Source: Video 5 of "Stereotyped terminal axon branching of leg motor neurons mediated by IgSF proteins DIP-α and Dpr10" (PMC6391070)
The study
The authors follow how motor neuron axons in the developing fly leg acquire their terminal shapes on muscles, and test whether cell-surface immunoglobulin-family proteins called DIPs and Dprs play a part.

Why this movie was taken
It is the DIP-α mutant half of a pair; Video 4 is the control, in which DIP-α is supplied. The animal is a live pupa (DIP-α-T2A-Gal4 over a DIP-α null allele), with the foreleg imaged through a window in the pupal case. The Gal4 drives GFP in neurons that normally express DIP-α; GFP is shown in yellow on a purple background, brighter meaning more signal. Muscles are not labelled. Single panel. The first frame labels two axons: αTi-ltm, whose target is the long tendon muscle of the tibia, and αTi-tadm, whose target is the tarsal depressor muscle. Z-stacks were taken every 10 min from about 35 to about 45 h after puparium formation; the printed clock (h:min) runs from 00:00 to 11:40. The caption gives a 50 µm scale bar.

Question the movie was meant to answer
How do the αTi-ltm axon and its fine projections behave over this period in an animal without DIP-α?

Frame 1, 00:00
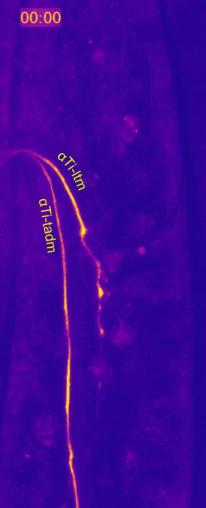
Two motor neurons are wiring the tibia of a living pupal foreleg. Their cell bodies lie in the ventral nerve cord, and each axon must leave the shared nerve, reach its own muscle and build a terminal there. Growing motor axons generally explore with actin-rich filopodia. Contacts that adhere can be stabilised into branches and later synapses, while the rest retract. DIP-α is a cell-surface immunoglobulin protein that binds Dpr6 and Dpr10, so a Dpr on muscle could provide such a hold. This animal lacks DIP-α, and the GFP marks neurons that would normally make it. The movie therefore asks whether αTi-ltm can keep and elaborate its contacts without it.

At about 35 h after puparium formation, both axons have already grown into the tibia and parted after a common arch, so early outgrowth and this separation can happen without DIP-α. αTi-tadm continues distally out of view as a smooth cable. αTi-ltm is robust down to a swelling, then thins into a beaded distal process with a few short, faint projections and dim traces beyond its last bright bead. The swellings are probably growth or branch points, though they could mark a weakly anchored axon. One frame cannot distinguish extension from retraction, and the unlabelled muscle leaves contact unproven.

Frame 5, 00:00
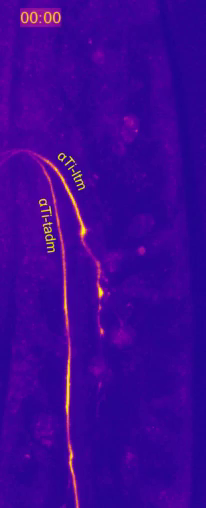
Neither axon has had time to do anything: the clock still reads 00:00, and αTi-ltm, its beads and its faint distal projections are identical to before, so this is the opening time point held on screen. The stillness therefore says nothing about whether the axon is stable or stalled without DIP-α. It serves only as the baseline at about 35 h. The telling comparison will be whether αTi-ltm's thin beaded process beyond the first swelling thickens and branches, or thins and withdraws, once the 10 min steps begin. αTi-tadm in the same leg offers a useful reference for movement or dimming that affects the whole preparation, although it lacks DIP-α too.

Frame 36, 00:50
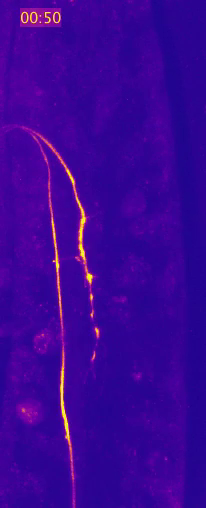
Without DIP-α, αTi-ltm still explores actively. Its stretch between the two main swellings, thin at the start, is thick and bright by 00:10 and mostly stays so through 00:50. A change this fast probably reflects cytoplasm moving in, or fine processes bundling along the shaft, rather than new synthesis, although a shift in depth could contribute.

Fine projections keep being replaced. A short side spur shows at 00:10, slender strands run beside the shaft at 00:30 and 00:40, and at 00:50 a faint thread spans toward αTi-tadm. Most last only one or two time points, as expected of filopodia that sample and let go, so protrusion itself does not require DIP-α. The distal process also fluctuates: its beads reposition, it fades at 00:30, and it is bright again with a faint forked tip at 00:50. The bright portion reaches farther than at first, but the initial dim traces reached about as far, so net growth is unproven.

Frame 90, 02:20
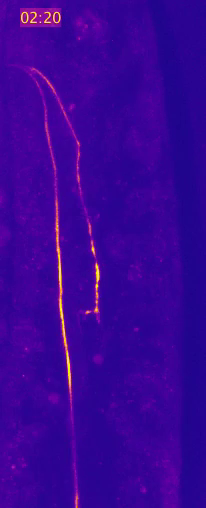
ΑTi-ltm is shifting its bulk toward its tip while failing to keep any side projections. The bridge toward αTi-tadm is gone by 01:00, replaced near its base by a looped projection that has itself vanished by 01:20. A sharp bend then forms in the proximal shaft by 01:30 and remains. Both axons and their arch move proximally with the surrounding tissue, so most of that displacement belongs to the leg, not to axon retraction.

Measured from the arch, the prominent swelling lies much farther distally at 01:10 than at 01:00. After that the bright material shifts back and forth along the process rather than advancing steadily. By 02:00 the beaded end splays into short filopodia, and at 02:20 it carries a short side process toward αTi-tadm plus a distal thread. Cytoplasm and membrane are probably being channelled into the thin leading process, so the beads look more like mobile cargo or growth-cone material than fixed branch points. The tip's overall reach barely changes.

The proximal shaft thins, but αTi-tadm also dims proximally at 02:20, so depth may contribute. Without DIP-α, then, exploration continues, but no side contact lasts.

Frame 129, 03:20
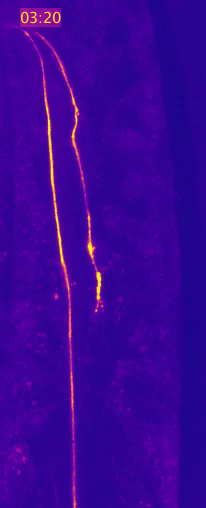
Without DIP-α, αTi-ltm keeps exploring and repacking its tip, but still holds no branch. The side process toward αTi-tadm is gone by 02:30. At 03:00 the leading end throws out a few long, faint, diverging threads. They are lost from view by 03:10, and at 03:20 only short filopodia splay from the tip. This turnover fits contacts sampled without lasting adhesion, although the unlabelled muscle means contact itself is inferred.

The beads between swelling and tip merge and separate from one time point to the next, supporting the idea of mobile material. By 03:20 much of the signal lies in two thick distal segments, probably cytoplasm and membrane gathered near the growth cone.

The arch and shaft bend keep moving proximally with the leg, while the bright tip moves less, so it ends nearly a fifth farther from the bend than at 02:20. That could be modest advance, or stretching of an axon held distally while the leg shifts. The shaft's kinks may be slack, but movement during the z-stack could exaggerate them.

A thin GFP-positive process beside αTi-tadm, glimpsed at the distal edge of view at 02:30, reaches farther in by 03:10 and is faint again at 03:20. Its neuron is unidentified.

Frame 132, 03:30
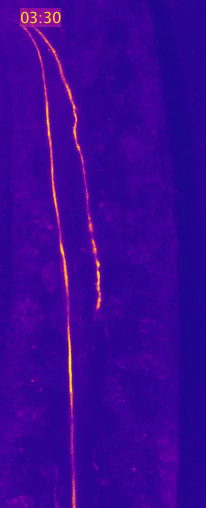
ΑTi-ltm redistributes its contents along the leading process without extending its reach. In 10 minutes the swelling with its small spur breaks into dimmer pieces, and the thick segment below spreads into a chain of beads. Bright signal now fills the axon almost to where the filopodia ended at 03:20, while those splayed filopodia are gone and the tip is a single blunt point.

One reading is that cytoplasm and membrane flowed into one of the filopodial paths while the others retracted, which is how growth cones often consolidate. Equally, the filopodia may simply have collapsed. Either way, the swelling's rapid break-up strengthens the view that it was mobile material, not an anchored branch point.

αTi-tadm also changes where along its length it is bright, so some of αTi-ltm's dimming may come from depth or movement. Without DIP-α, the axon again ends the interval with no visible side branch.

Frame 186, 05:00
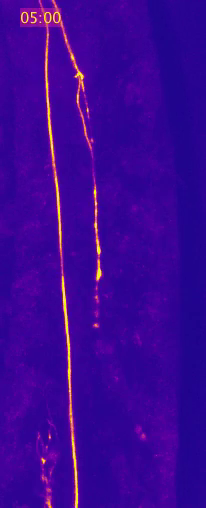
ΑTi-ltm now shows a second strand that persists, the first to do so. A faint line bypasses the shaft bend at 04:30, and by 05:00 it is a bright, beaded strand running distally beside the main shaft from a knob with short spurs. It could be a collateral growing along its parent, or fibres in one bundle pulled apart. Either way, "no lasting side branch" now needs qualifying, and the bend may be more than slack or z-stack distortion.

The leading end still turns over. Threads past the tip at 03:40 and 04:10 are lost, and a thick distal segment at 04:20 breaks into a swelling and beads that shift back and forth. By 05:00 one swelling lies distally, with only a thin beaded process beyond. The bend moves proximally with the leg while the tip holds its place or gains a little, so the stretch between them lengthens by about a fifth from 03:30 to 05:00. The tip thus advances relative to the tissue sliding past it, which fits growth, stretching of an axon held distally, or both.

The fine processes at the distal edge beside αTi-tadm become a branched process that is bright by 04:40. Its neuron is unidentified, and leg movement may have carried it into view, but it shows that a GFP-positive neuron can hold a branched arbor without DIP-α.

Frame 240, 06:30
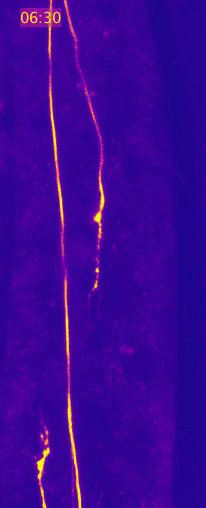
Without DIP-α, αTi-ltm loses its best candidate for a lasting collateral: the second strand is fragmentary at 05:10, a faint trace at 05:20 and gone by 05:30, leaving one shaft. It probably retracted or rejoined its parent, so my 05:00 note overrated its persistence.

The axon sends out short processes on both sides at 05:20 and again at 05:40. Near the one facing αTi-tadm at 05:40, a wedge-shaped knob forms by 06:00 and stays at nearly the same distance from the proximal bend through 06:30. It bears a thin side process at 06:00 and 06:10 that is lost by 06:20. This site looks less like mobile cargo and may be a local hold or early branch point, but it does not keep what it sprouts.

Material beyond the knob thins by 06:00, then refills into beads, with two faint threads at the tip by 06:30. Between 05:10 and 06:20 the tip and the bend both slide proximally, farther than the surrounding tissue does, while keeping about the same spacing. The distal axon as a whole therefore probably withdrew a little or was pulled proximally, rather than only riding with the leg.

The unidentified arbor also condenses into a knot and loses fine branches, so its arbor is not stably held either.

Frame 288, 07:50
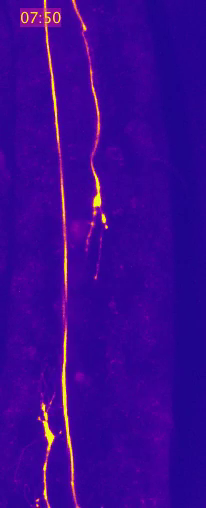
ΑTi-ltm abandons its wedge-shaped knob, sprouts again at about the same place, and ends the interval with a newly forked tip. The knob persists at 06:40 but is gone by 06:50, which argues against my suggestion of a stable hold. Cytoplasm and membrane then probably pool distally, as a beaded leading process fills by 07:10 and much of its signal gathers into a thick segment by 07:20. At 07:30 a distinct spur with a curved, thin end extends toward αTi-tadm. By 07:40 it is gone and the leading process has dropped from view, leaving a swelling with short prongs, though a depth change could hide a thin process for one time point. By 07:50 two diverging thin processes leave the swelling, one ending in a long thread that restores the earlier reach.

The 07:30 spur and this fork lie about as far from the proximal bend as the lost knob, roughly 70% of the way to the tip, so a preferred sprouting site is likely. There is no net gain in reach, and a single time point cannot show whether the fork will last.

The unidentified arbor thickens and fills proximally while its filopodia turn over; one briefly reaches toward αTi-tadm at 06:50. Without DIP-α, this GFP-positive neuron can still consolidate a process, at least for now.

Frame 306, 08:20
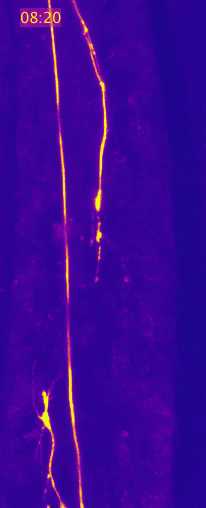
Without DIP-α, αTi-ltm cannot keep the fork it made at 07:50. By 08:00 the swelling and the base of one prong fuse into a short oblique segment with only a faint thread beyond. By 08:10 a single beaded process leads, with short spurs at its base. At 08:20 a second bead lies along it, with at most a faint thread splaying sideways, and the tip reaches about as far as before. One path was probably refilled while the other emptied, consolidation without net growth.

The shaft behind thickens and loses its curves while the swelling stays at a similar distance from the proximal bead. Cytoplasm moving in, or slack being taken up, could explain this, though depth may contribute. Just distal to that bead, at 08:20, the shaft looks doubled by a fine parallel strand, near where the earlier one arose.

The unidentified arbor bristles with short side processes at 08:10, including one reaching toward αTi-tadm, then condenses with longer, finer filopodia by 08:20. Its stem now converges distally on αTi-tadm, so it may be a recurrent branch of that axon, but no junction is visible.

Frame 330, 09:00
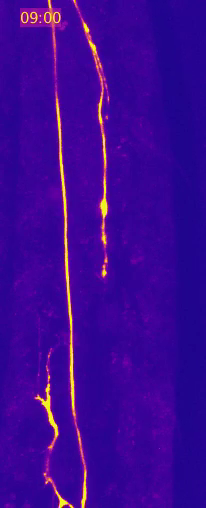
Without DIP-α, αTi-ltm goes on reshuffling its terminal without extending it. A spur just proximal to the swelling at 08:30 is gone by 08:40, when signal has concentrated in a bead at the tip with a faint thread beyond. By 08:50 the terminal holds two joined swellings and a thick distal segment; at 09:00 one swelling leads into a beaded process, with no side branch along it. Its reach is about unchanged, so cytoplasm and membrane are probably moving back and forth within a fixed length.

Near the proximal bend, the thin strand first apparent at 08:20 now runs farther beside the shaft, ends near a small spot by 08:40, and stands apart from the shaft at 09:00. It could be a new collateral or a fibre separating from the bundle, as with the earlier one that was lost.

The unidentified arbor condenses by 08:40, then re-extends: at 08:50 one fine process reaches αTi-tadm, and by 09:00 a longer beaded process points proximally. Its brighter base now nearly meets αTi-tadm, strengthening the case that it is a branch of that axon.

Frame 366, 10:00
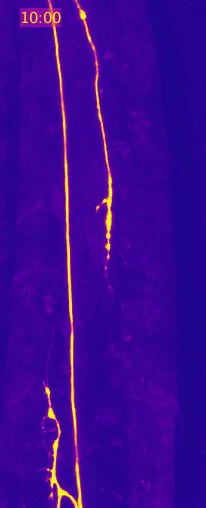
Without DIP-α, αTi-ltm loses a second candidate collateral. The strand beside its proximal shaft closes in on the shaft by 09:30, leaves only a nub by 09:40, and is gone by 10:00, so it probably rejoined or retracted like the earlier one. A spur then grows from the terminal swelling toward αTi-tadm at 09:40, nearly disappears at 09:50, and is a longer, bent process at 10:00. The site may be favoured for sprouting, but this process is not yet a stable branch.

Faint beads at the tip now lie somewhat farther from the proximal bead, while the shaft's kink straightens. Slack taken up or modest growth could explain that.

The distal arbor now visibly meets αTi-tadm through a forked base, so it is very probably that axon's recurrent branch. Its proximally pointing process collapses by 09:20 and partly re-forms by 09:40, and thin side processes make loops by 10:00. Its main stem thus survives while its fine projections turn over, showing that a branch can be kept without DIP-α.

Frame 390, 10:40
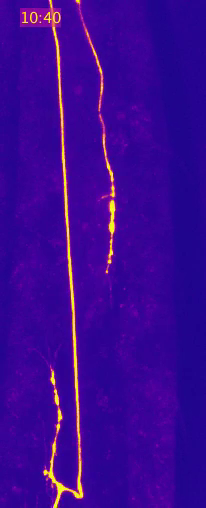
Without DIP-α, αTi-ltm keeps sprouting from one site but cannot hold the product. Its bent spur toward αTi-tadm shortens by 10:10 and is almost gone by 10:20; a thin one returns at about the same place by 10:30–10:40. This suggests a locally favoured site for protrusion rather than a stable branch. Faint threads splay at the tip at 10:10, then one leads. Bright beads refill the previously faint end by 10:40, while the shaft bends again, so cytoplasm probably moved into an existing path, with at most slight growth.

As the leg shifts proximally, the distal junction shows αTi-tadm itself turning sharply and dividing into a proximally directed and a distal process. This corrects my picture of a side branch on a continuing cable: it looks like the axon's own terminal fork. The proximal process loses its loops by 10:20 and most side spines by 10:30, yet its stem persists and ends in fresh, splayed threads at 10:40.

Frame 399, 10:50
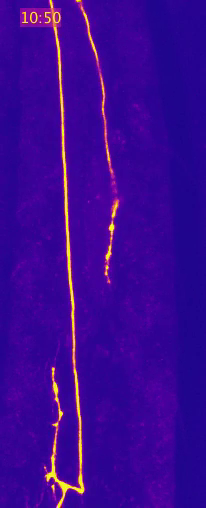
Without DIP-α, αTi-ltm again loses the spur at its favoured sprouting site and spreads its contents toward the tip. The thin process facing αTi-tadm is gone by 10:50, and the two large swellings below its base have become a soft-edged segment and one smaller bead. Beads now reach slightly farther, into the stretch where only a faint thread led at 10:40, but no thread is seen beyond. Cytoplasm probably filled that path, and the straighter shaft could also have carried the tip distally, so this is at most slight growth. The shaft just above is dim and banded, probably from movement or depth during the stack, which could hide a faint spur.

αTi-tadm's proximally directed branch keeps its stem and length, while its splayed end threads give way to one fine thread angled toward the parent axon. A short spur appears midway and the base grows more spiny, again showing fine turnover on a retained branch.

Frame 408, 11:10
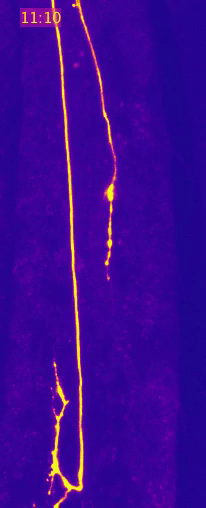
Without DIP-α, αTi-ltm gathers its contents back into one swelling and then partly refills the process beyond it, with no gain in reach. By 11:00 the soft-edged segment has become a large, bright swelling while the beads beyond sit farther apart. By 11:10 the swelling is more compact and a more continuous chain of beads leads to the same faint end. Cytoplasm and membrane are probably shuttling within an existing path, so the slight advance I suggested at 10:50 did not build into growth.

The swelling bears only a faint, short nub facing αTi-tadm, near the favoured sprouting site. It is still there at 11:10 but blurred, and has not become a branch.

αTi-tadm's proximally directed branch again keeps its stem. Its end thread is lost by 11:00, then by 11:10 the end thins to a taper, a pointed kink forms toward the parent axon, and a fine strand appears on the opposite side.

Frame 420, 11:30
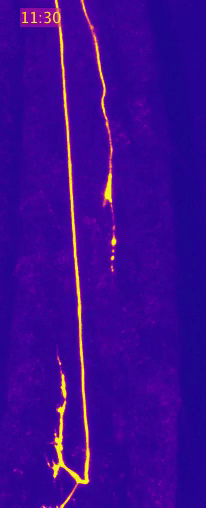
Without DIP-α, αTi-ltm sprouts again at its favoured site and loses most of the product within 10 minutes. The faint nub on the swelling becomes a distinct spur toward αTi-tadm by 11:20, as the tip splays into two short, faint threads. By 11:30 the spur is a dim stub angled distally and the tip fork is gone. The process just beyond the swelling also fades to a thread with a few separated beads, while the swelling lengthens into a wedge, so cytoplasm has probably drained from the stretch it had refilled. Allowing for the leg's small proximal shift, the tip's reach is about unchanged.

αTi-tadm's proximally directed branch turns over too but keeps its stem. Its pointed kink and most of the opposite strand are lost by 11:20, leaving a stub. Its end rounds into beads, then spreads into a thick segment with a slightly longer thread by 11:30.

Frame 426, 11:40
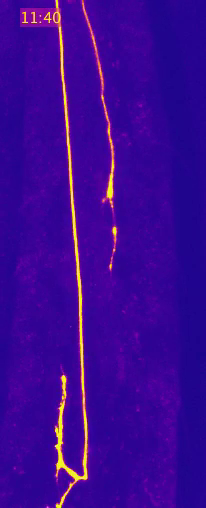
Without DIP-α, αTi-ltm ends the recording at about the same reach, still reworking a simple, thin terminal. The stub at its favoured site is now a short spur ending in a small bead toward αTi-tadm, so sprouting has resumed or the stub has been remodelled. The swelling narrows, and the separated beads beyond it give way to a thin, curved process with one main bead, probably as cytoplasm redistributes again. The shaft dims proximally while αTi-tadm stays bright, though a local depth change remains possible.

αTi-tadm's proximally directed branch loses most basal spines and its midway stub, and its end shortens to a rounded tip with a faint thread, but the stem survives.

Across the movie, αTi-ltm kept exploring without consolidating a lasting side branch. That fits weak stabilisation of muscle contacts without DIP-α, but attributing it to DIP-α requires the control, and contact was never directly visible.

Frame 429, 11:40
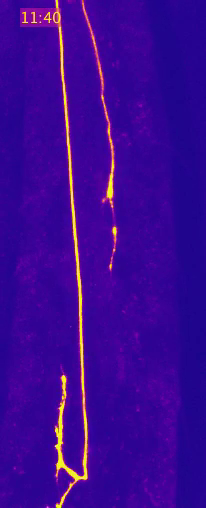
Neither axon changes here: the clock stays at 11:40 and both are identical to before, so this is the last time point held on screen. The stillness does not mean that αTi-ltm has stopped exploring or settled. Its short beaded spur at the favoured sprouting site, and the thin process with one main bead beyond the swelling, have been seen at only one time point, and earlier spurs there mostly shrank or vanished within 10 to 20 minutes.

At about 45 h, then, αTi-ltm without DIP-α is still an unbranched shaft with a slender, changeable end, while αTi-tadm, equally mutant, holds its terminal fork. That contrast suggests the defect is not a general inability to keep branches, perhaps because αTi-tadm relies on other adhesion molecules. Whether αTi-ltm would normally have branched by now can be judged only against the control.

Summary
Motor axons build terminals by sending out fine projections, keeping those that adhere and withdrawing the rest. DIP-α on the axon, binding Dpr6 or Dpr10 on muscle, could supply that adhesion; this animal lacks it. In larvae without DIP-α, motor filopodia still reach muscle 4 but never become boutons (PMC6391064).

At 00:00 (about 35 h), αTi-ltm had already separated from αTi-tadm, so early outgrowth can occur without DIP-α. Until about 05:00 its tip nearly held its place while the leg tissue slid proximally, so the bright portion gained on that tissue and the stretch from the shaft bend to the tip lengthened by well over half from 01:30. This fits growth into the path first marked by dim traces, stretching, or both. From 05:10 to 06:20 the whole distal axon slipped proximally, farther than the tissue; afterwards its reach changed little, with about a tenth more length between 09:00 and 10:40. Filopodia, spurs and tip forks kept appearing, mostly vanishing within 10 to 20 minutes. Longer-lived candidates also failed: a parallel strand (04:30–05:20), a knob (06:00–06:40) and another strand from near the same bend (08:20–09:30). Beads and swellings merged and dispersed, probably as cytoplasm and membrane redistributed.

αTi-tadm's proximally directed branch sent fine processes into view by 03:10, was bright by 04:40, and kept its stem to 11:40 while its fine processes turned over.

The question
Without DIP-α, αTi-ltm keeps making fine projections but consolidates none into a lasting side branch. It ends as a slender shaft with a changeable tip and, at 11:40, one short spur. Splayed filopodia at 03:20 and the simpler beaded process at 08:20 and 10:50 show this, as do the spur at 07:30, gone by 07:40, the fork at 07:50, lost by 08:00, and the spur at 11:20, reduced by 11:30.

The movie answers the descriptive question clearly, within 10-minute sampling and shifting depth. In the control, Video 4, αTi-ltm bears a side branch from about 01:20, remodels it, and still holds a long hooked branch at 11:20. The contrast supports a role for DIP-α in keeping branches. Weak stabilisation on muscle remains an inference, because contact is invisible and each movie shows one animal.

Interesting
1. αTi-tadm, equally mutant, holds a terminal fork (10:50, 11:40). In Video 4 it likewise turns sharply and sends an arbor proximally, so this terminal looks broadly normal. Other adhesion molecules may suffice there. The retention is certain, the explanation is not. Remove candidate adhesion molecules from this neuron.

2. αTi-ltm repeatedly sprouts toward αTi-tadm from one region, about 70% of the way from the proximal bend to the tip (05:40, 06:00, 07:30, 09:40, 10:30). Spurs near the terminal swelling at 11:20 and 11:40 probably continue this series. A local cue or retained actin or microtubule machinery could favour it. I am fairly confident of the recurrence, not of its cause. The control's lasting branch points away from αTi-tadm, so these sprouts may not be its failed equivalent. Image actin, microtubule ends and muscle together every minute, and ask whether DIP-α resupplied to this neuron turns the sprouts into branches.

3. αTi-ltm's terminal drains and refills within 10 minutes without matching growth (10:50–11:40). Cytoplasm and membrane may shuttle along an existing path. Redistribution is fairly certain, its mechanism speculative. Photoconvert one swelling, with separate membrane and cytosolic markers and denser z-sampling to exclude depth effects.

